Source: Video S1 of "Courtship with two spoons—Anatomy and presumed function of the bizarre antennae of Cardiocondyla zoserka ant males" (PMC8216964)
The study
The authors kept two colonies of this West African ant, collected in Côte d'Ivoire, in the laboratory. They watched how winged males behave towards winged female sexuals (young queens), other males and workers, and examined the male antennae by electron microscopy and histology. Males have antennae with broad, cup-shaped tips; queens and workers have ordinary antennae. Both males and female sexuals can carry wings.

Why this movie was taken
It accompanies the behavioural observations. Living, untreated ants are filmed in ordinary light, with no stain or marker. Ants were observed in slit nests under glass, and some males and female sexuals were moved to small glass vials away from workers. The paper mentions a USB microscope camera for snapshot recording. The first and last frames differ in setting, so the file probably joins several clips; which setting each shows is not stated. The file has no descriptive caption. Frame interval, playback speed and scale are not given.

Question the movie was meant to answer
How do males and female sexuals behave when they meet, including how the male holds and moves its body and antennae, and how the partner responds?

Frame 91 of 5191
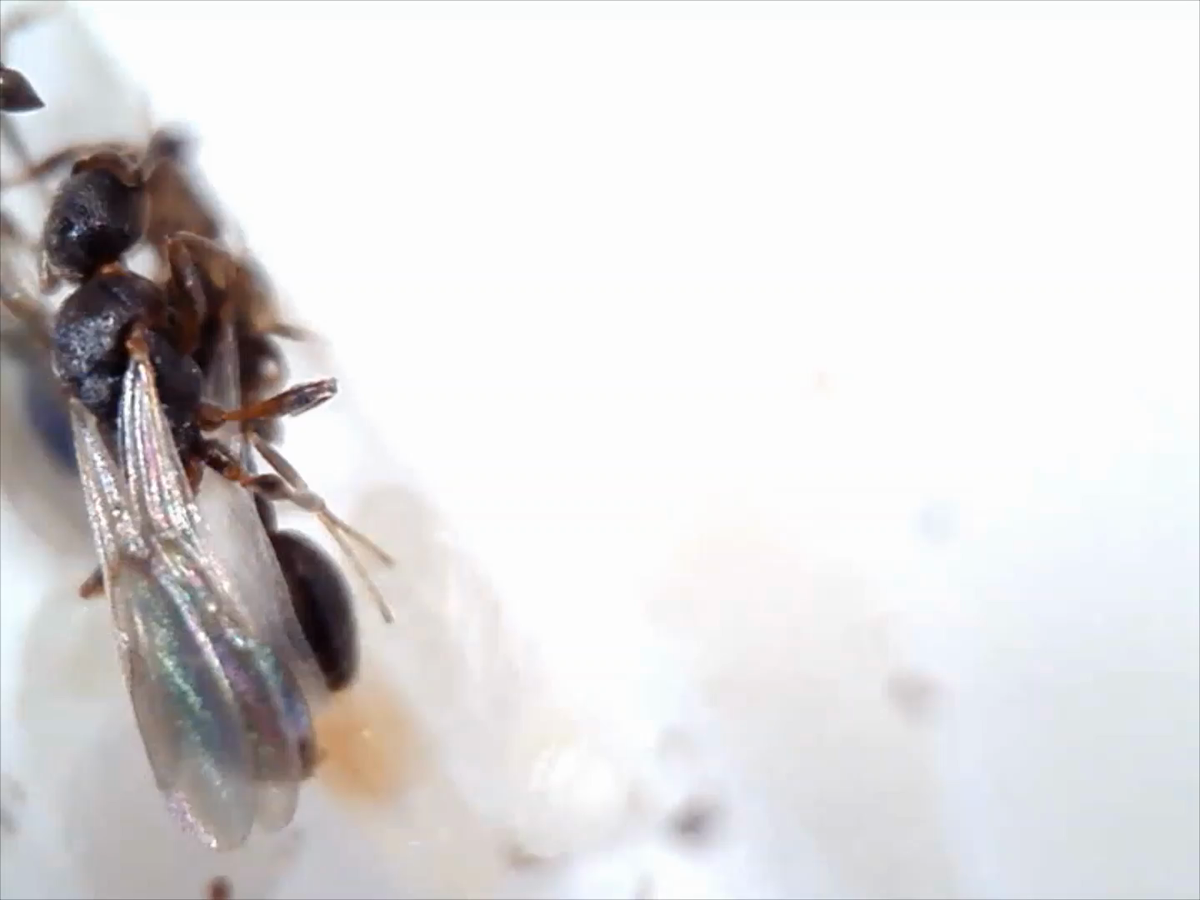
Two adult ants are in close body contact, probably a courting or mounting pair: the opening title calls the clip a copulation attempt in the nest, although this one view cannot show how far it has gone. The nearer ant carries long membranous wings, folded back over its abdomen and anchored on a bulky, flight-muscle-filled thorax, so it is a sexual rather than a worker. A second ant lies beside and partly beneath it, facing roughly the same way, with its dark gaster emerging past the wings and its legs overlapping those of its partner. I cannot sex either animal yet, because the antennal tips of the pair, cup-shaped only in males, are not clearly resolved. Pale, soft, out-of-focus shapes around them are probably brood, which fits the nest setting.

In ants, males usually live briefly and contribute little beyond sperm, while young queens mate early in adult life and store it. In several other Cardiocondyla species mating occurs inside the nest (PMC6551906), where contact, antennation and cuticular chemicals can guide recognition. The male's broad antennal cups could therefore deliver a secretion, sense the partner or grip her; the movie can show how they are placed and moved, but not their chemistry. What to watch is whether the male brings them to the female's head or antennae, and whether she stays still, answers or leaves.

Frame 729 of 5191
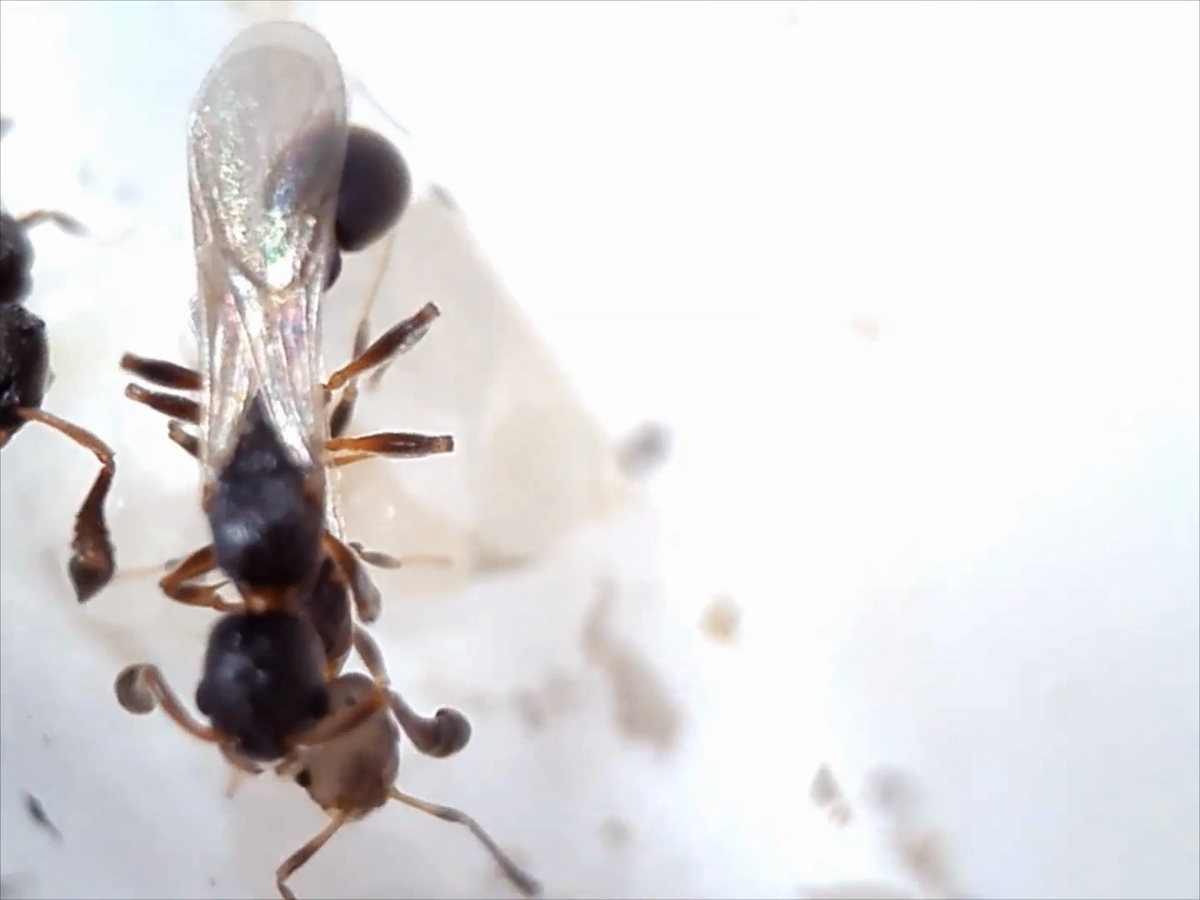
The upper ant is a male riding on a female, and he stays mounted in every view while the pair changes heading. His elbowed antennae end in the broad cups found only in males, which settles the sex I left open earlier. His partner has slender, ordinary antennae, a paler head and a separate pair of frosted wings running from her own thorax along her gaster, so she is a winged female sexual, most likely a young queen.

He keeps his head over or beside hers, with his antennae bent down around it. One cup lies against her head in one view, and later one scape crosses it. That placement would suit contact signalling, secretion transfer or bracing. Her antennae stay mostly extended and she does not throw him off. Her thin legs reach the floor while his are splayed and folded, so she probably carries him. Their gasters look separate, so this looks like courtship or guarding rather than copulation.

A second winged male with the same antennae repeatedly walks right alongside the pair, at times overlapping their wings or rear, but I see no fight.

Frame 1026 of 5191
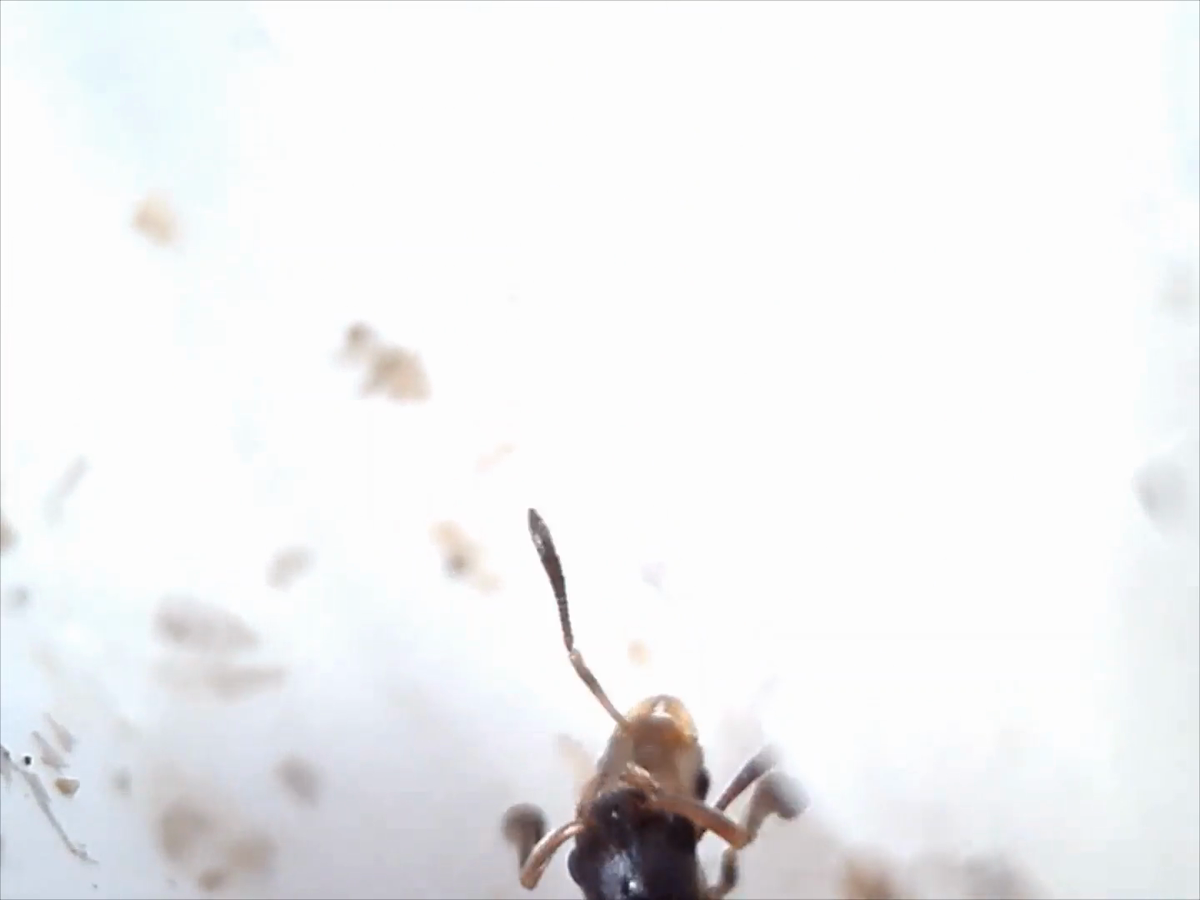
The male keeps his place on the female through sharp turns and through contact with another winged ant, so his riding is a sustained, actively held posture. The pair nearly reverses heading, and at one point he tips to her side with his head low beside hers, then is back over her. Her slender antennae stay spread ahead, as in a walking ant, so she probably still steers and carries him. She shows no obvious attempt to dislodge him.

His elbowed antennae again bracket her head, one cup on each side. This return after disturbance strengthens the idea that the position matters, whether for signalling or for steadying him; any secretion is still a guess.

Another winged sexual clambers across his head and thorax, and later a winged ant crosses his rear. I see no biting or displacement, which suggests tolerance. The climber's visible antenna looks slender, so I would not assume it is the second male noted earlier. No genital contact is visible.

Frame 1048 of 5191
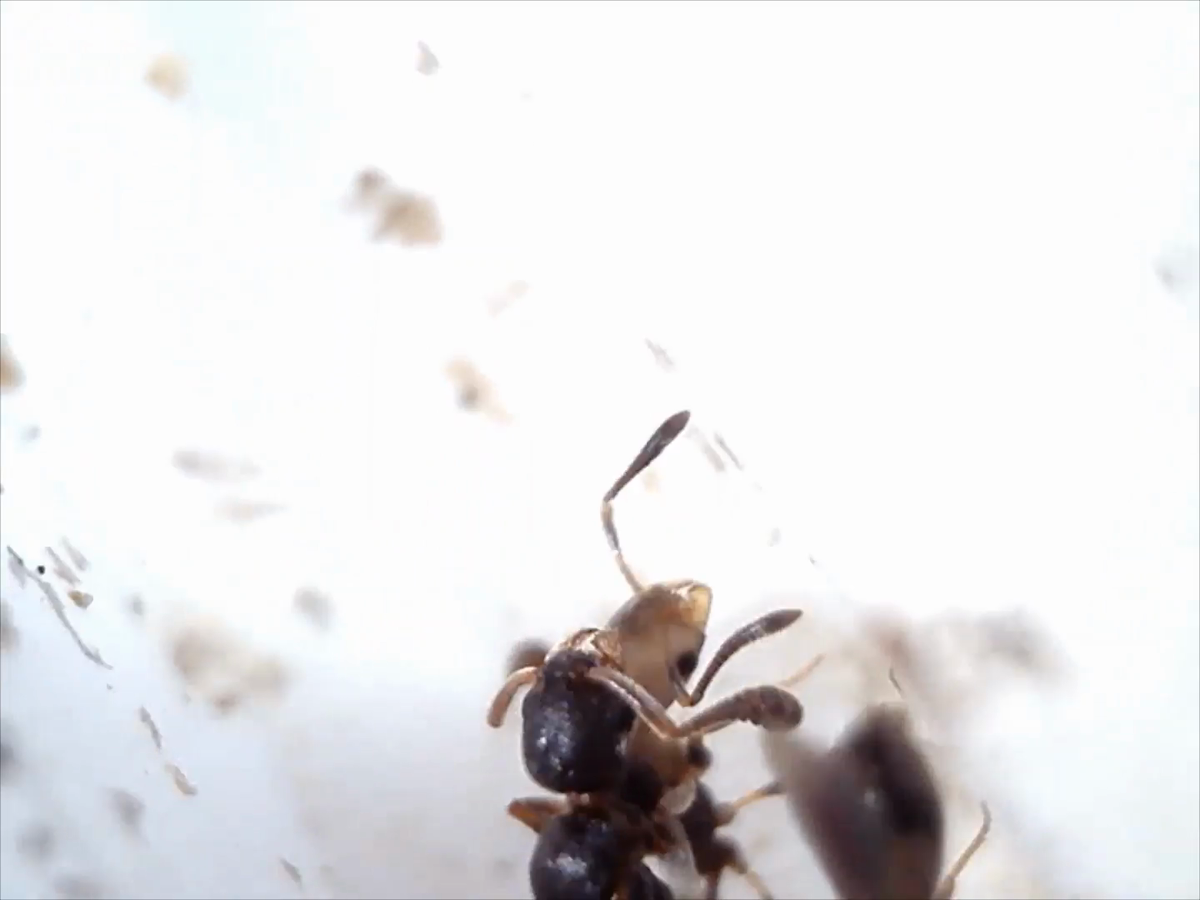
The female probes ahead with her antennae while the male keeps his place over her, so mounting does not stop her sensing her surroundings. One antenna, stretched forward at first, quickly folds across the front of her head and then opens again. This is probably ordinary sampling of odour and touch; I see nothing that shows it is a response to courtship. She makes little progress, since most of the pair's apparent advance is a shift of the view.

As her head turns and tilts, his head comes to lie behind and to one side of it, with his mouthparts near its rear edge. I cannot see whether his mandibles grip. His scapes still arch out on both sides, but the clearer cup now hangs free beside her other antenna. That weakens bracing as the cups' constant role, leaving signalling or intermittent contact possible. The arrangement then holds nearly still, with another ant close by and no visible attack.

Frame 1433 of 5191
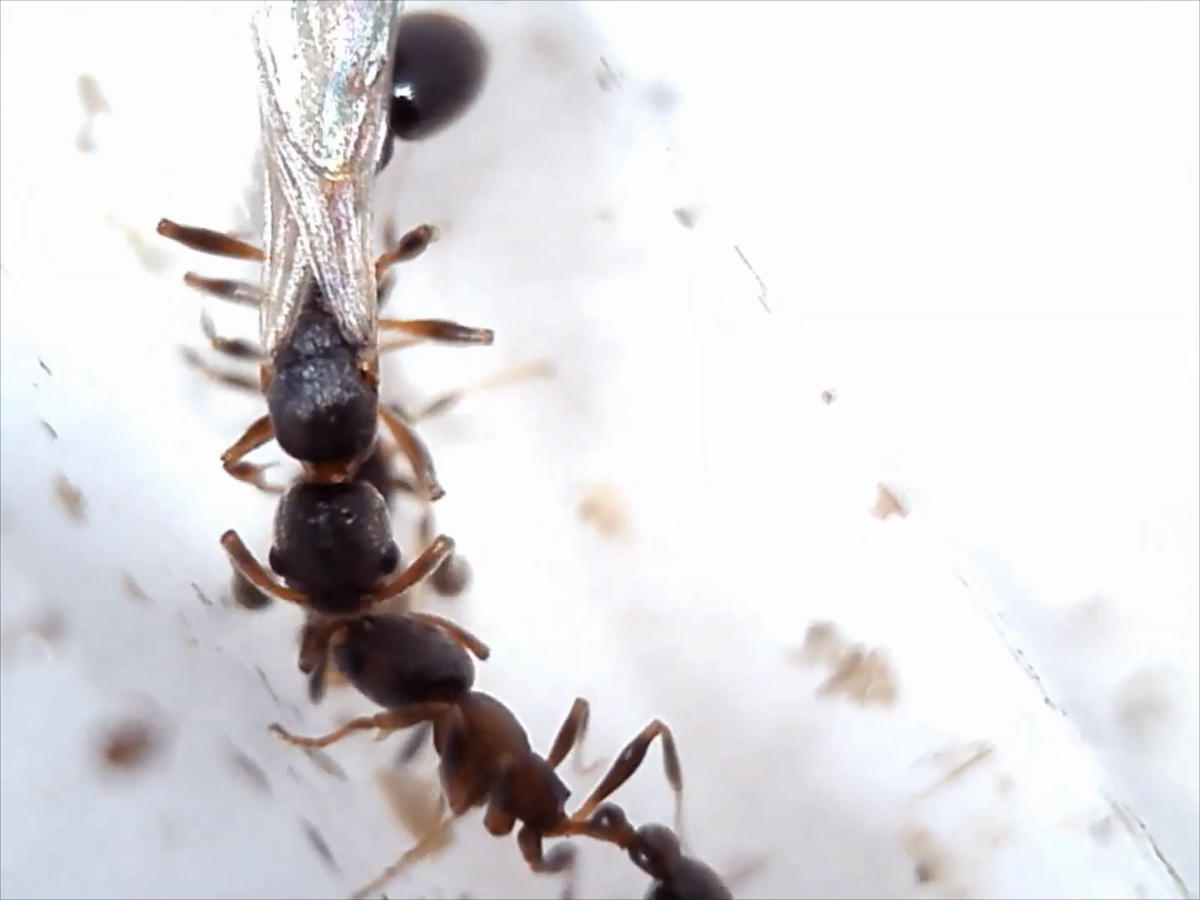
The male makes a copulation attempt in the nest without leaving the young queen's back. When the pair tips over we see them from the side: his gaster starts well apart from hers, with a pale, pointed projection at its end, probably exposed genitalia. He then turns that end upward and swings the whole gaster round behind hers, so that his tip reaches the end of her gaster and is partly hidden by her wings. She hardly bends her own gaster, so the reaching is his. The tips come very close, but I cannot see them join, and once the pair is upright his gaster lies straight again. If they touched, it was brief.

His mandibles are clear of her through much of this, which argues against a constant jaw grip. His legs hold her thorax and waist, and at least one antenna reaches across to her head. Upright again, his cups hang free on either side of her head, so contact seems to come and go.

Another winged ant walks away past them before the tilt, and a wingless ant with a narrow thorax, a worker, passes close by during it. Later a worker meets the pair head to head, its head just in front of his. This is probably antennal inspection; I see no biting or dragging, and he stays mounted.

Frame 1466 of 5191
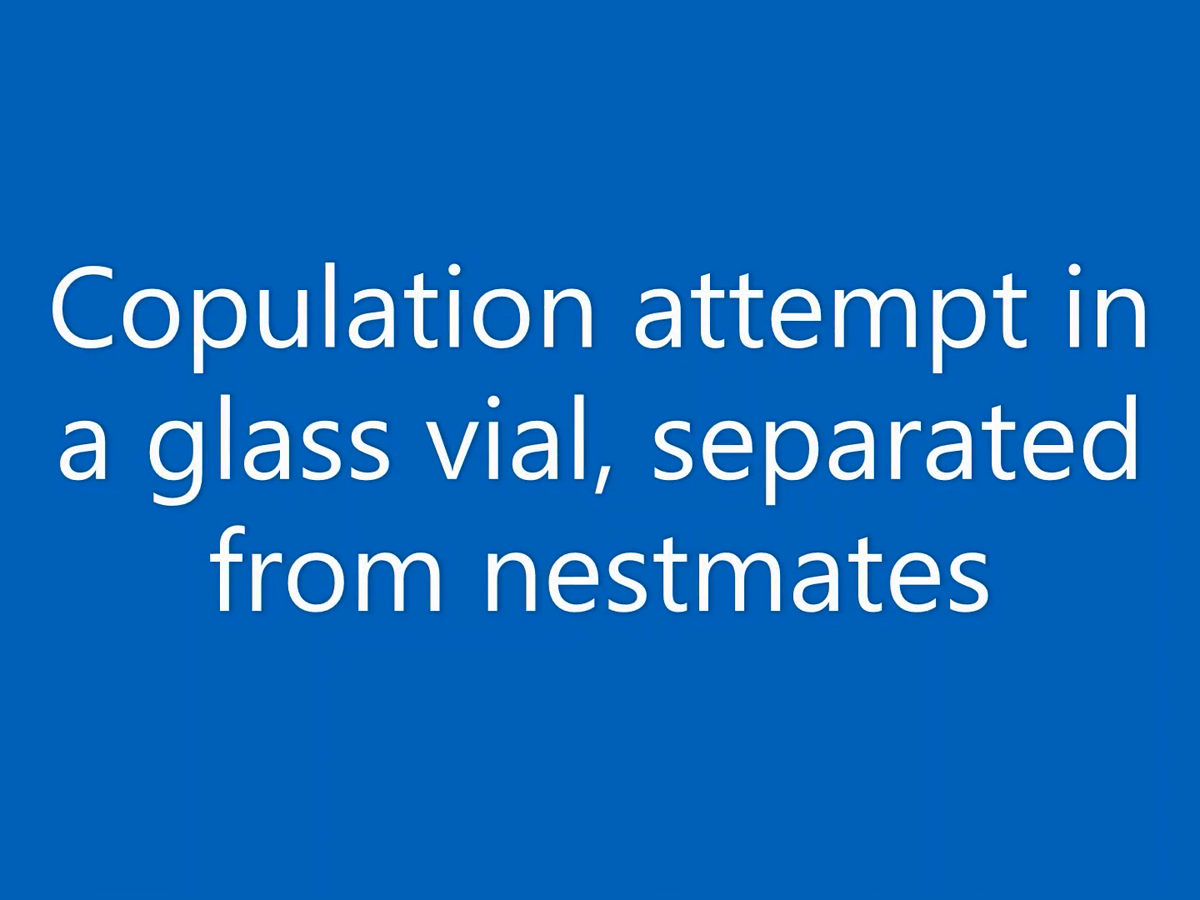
No ant behaviour is visible here: the riding clip has ended, and a title announces a copulation attempt in a glass vial, separated from nestmates. The mounted male was last seen still on the young queen, head to head with a worker, so his dismounting, or any further attempt after the one seen from the side, went unrecorded. The next pair may be different animals and should not be read as the same courtship continuing.

The contrast with the opening title, which placed the first clip in the nest, fits the workers and extra winged sexuals around that pair. Separation should remove worker inspection, so whatever follows should depend more on the sexuals themselves, though confinement may also alter their behaviour. "Attempt" is the authors' reading and does not establish sperm transfer. The useful test is whether the male again curls his gaster tip round to hers, where his antennal cups go as he does so, and whether she allows it.

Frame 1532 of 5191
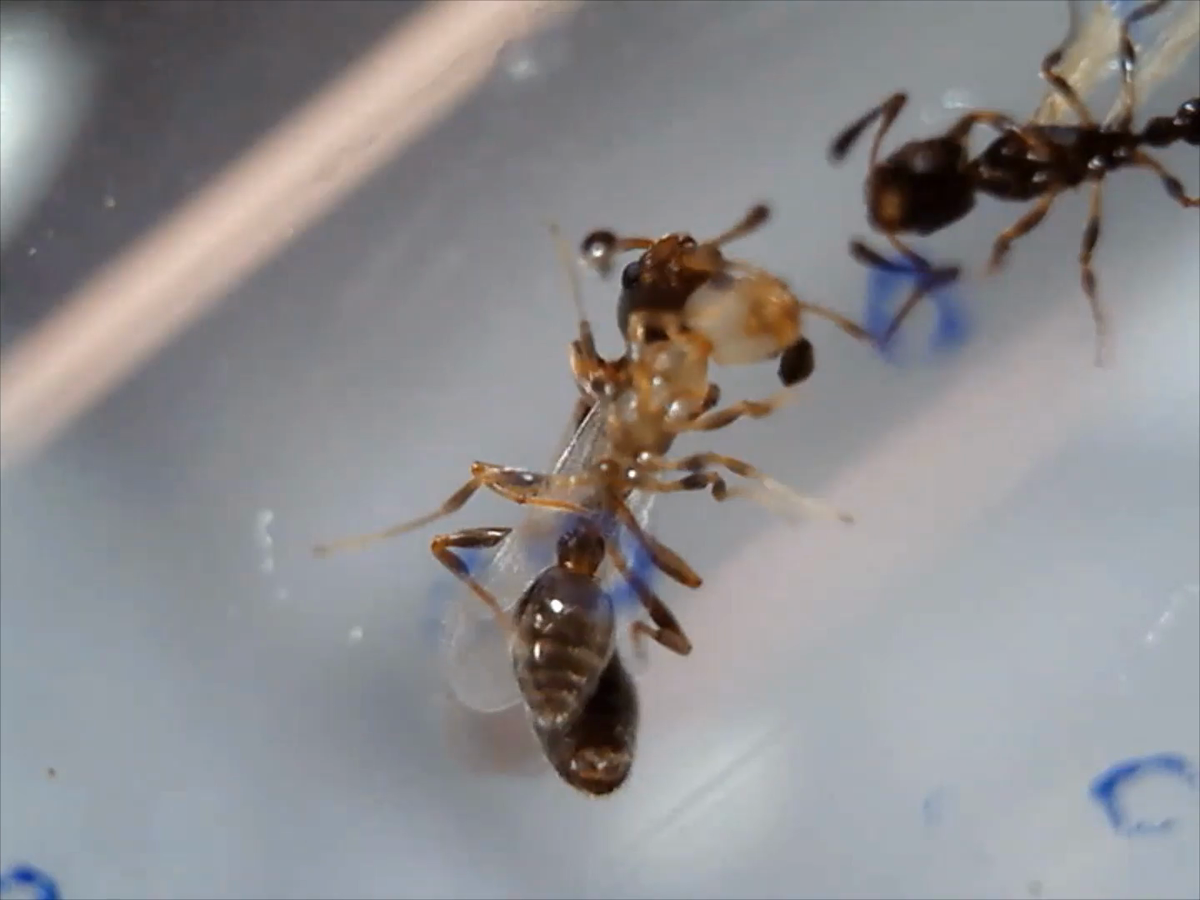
A male and female are again pressed body to body, probably mounted, but this clip begins with contact already established, so it shows neither his approach nor his climb. The pair seems to be seen mostly from below through the glass, with the pale head, thorax and leg bases probably hers and his darker, large-eyed head beside them. One of his cups hangs free; another dark, cup-like tip lies beside her head, which again suits intermittent contact rather than a fixed grip. The bright spot on the free cup could be glare, so it is not evidence of secretion.

Their gasters overlap, but the tips appear offset, so I cannot confirm genital coupling.

A slender, dark ant faces them, and its antenna crosses or touches one apparently extended from the female, probably as mutual antennation. Pale wings rise from its back and its antennae are slender, so it is probably another female sexual rather than a worker. Separation from nestmates therefore need not mean that the pair is alone. I see no biting or seizing.

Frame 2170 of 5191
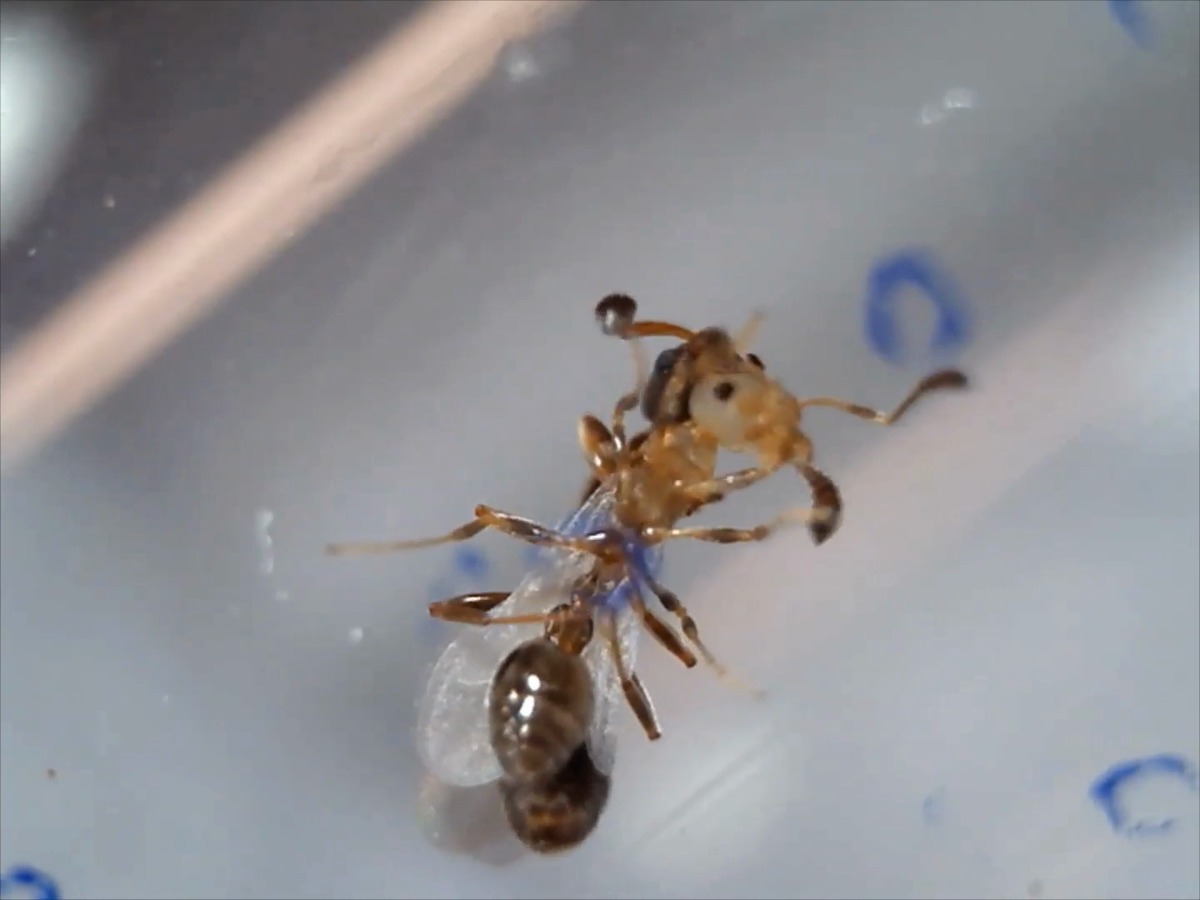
The male keeps riding, and the young queen stays almost in place, so this clip shows prolonged mounting with little travel and no resolved copulation. Seen from below, her head rolls sideways until an eye faces us, while her slender antennae repeatedly reach ahead, fold and reopen. She is neither limp nor visibly struggling; tolerance is likely, though his weight and hold may also restrain her.

His large-eyed head stays just behind hers. The cup on his free side draws in close and later swings outward again, while his other cup repeatedly lies beside her mouth region. This mobility fits repeated touching or sampling better than a locked clasp.

Their gasters slide and shift against each other, so he is probably adjusting his hind body. His gaster end shows past hers, once turned toward it, but I cannot see stable genital coupling.

The dark winged visitor walks once around the pair, past their heads, along their side and behind his rear, probing with slender antennae, and then leaves. It is probably another female sexual. None of this contact breaks the mount.

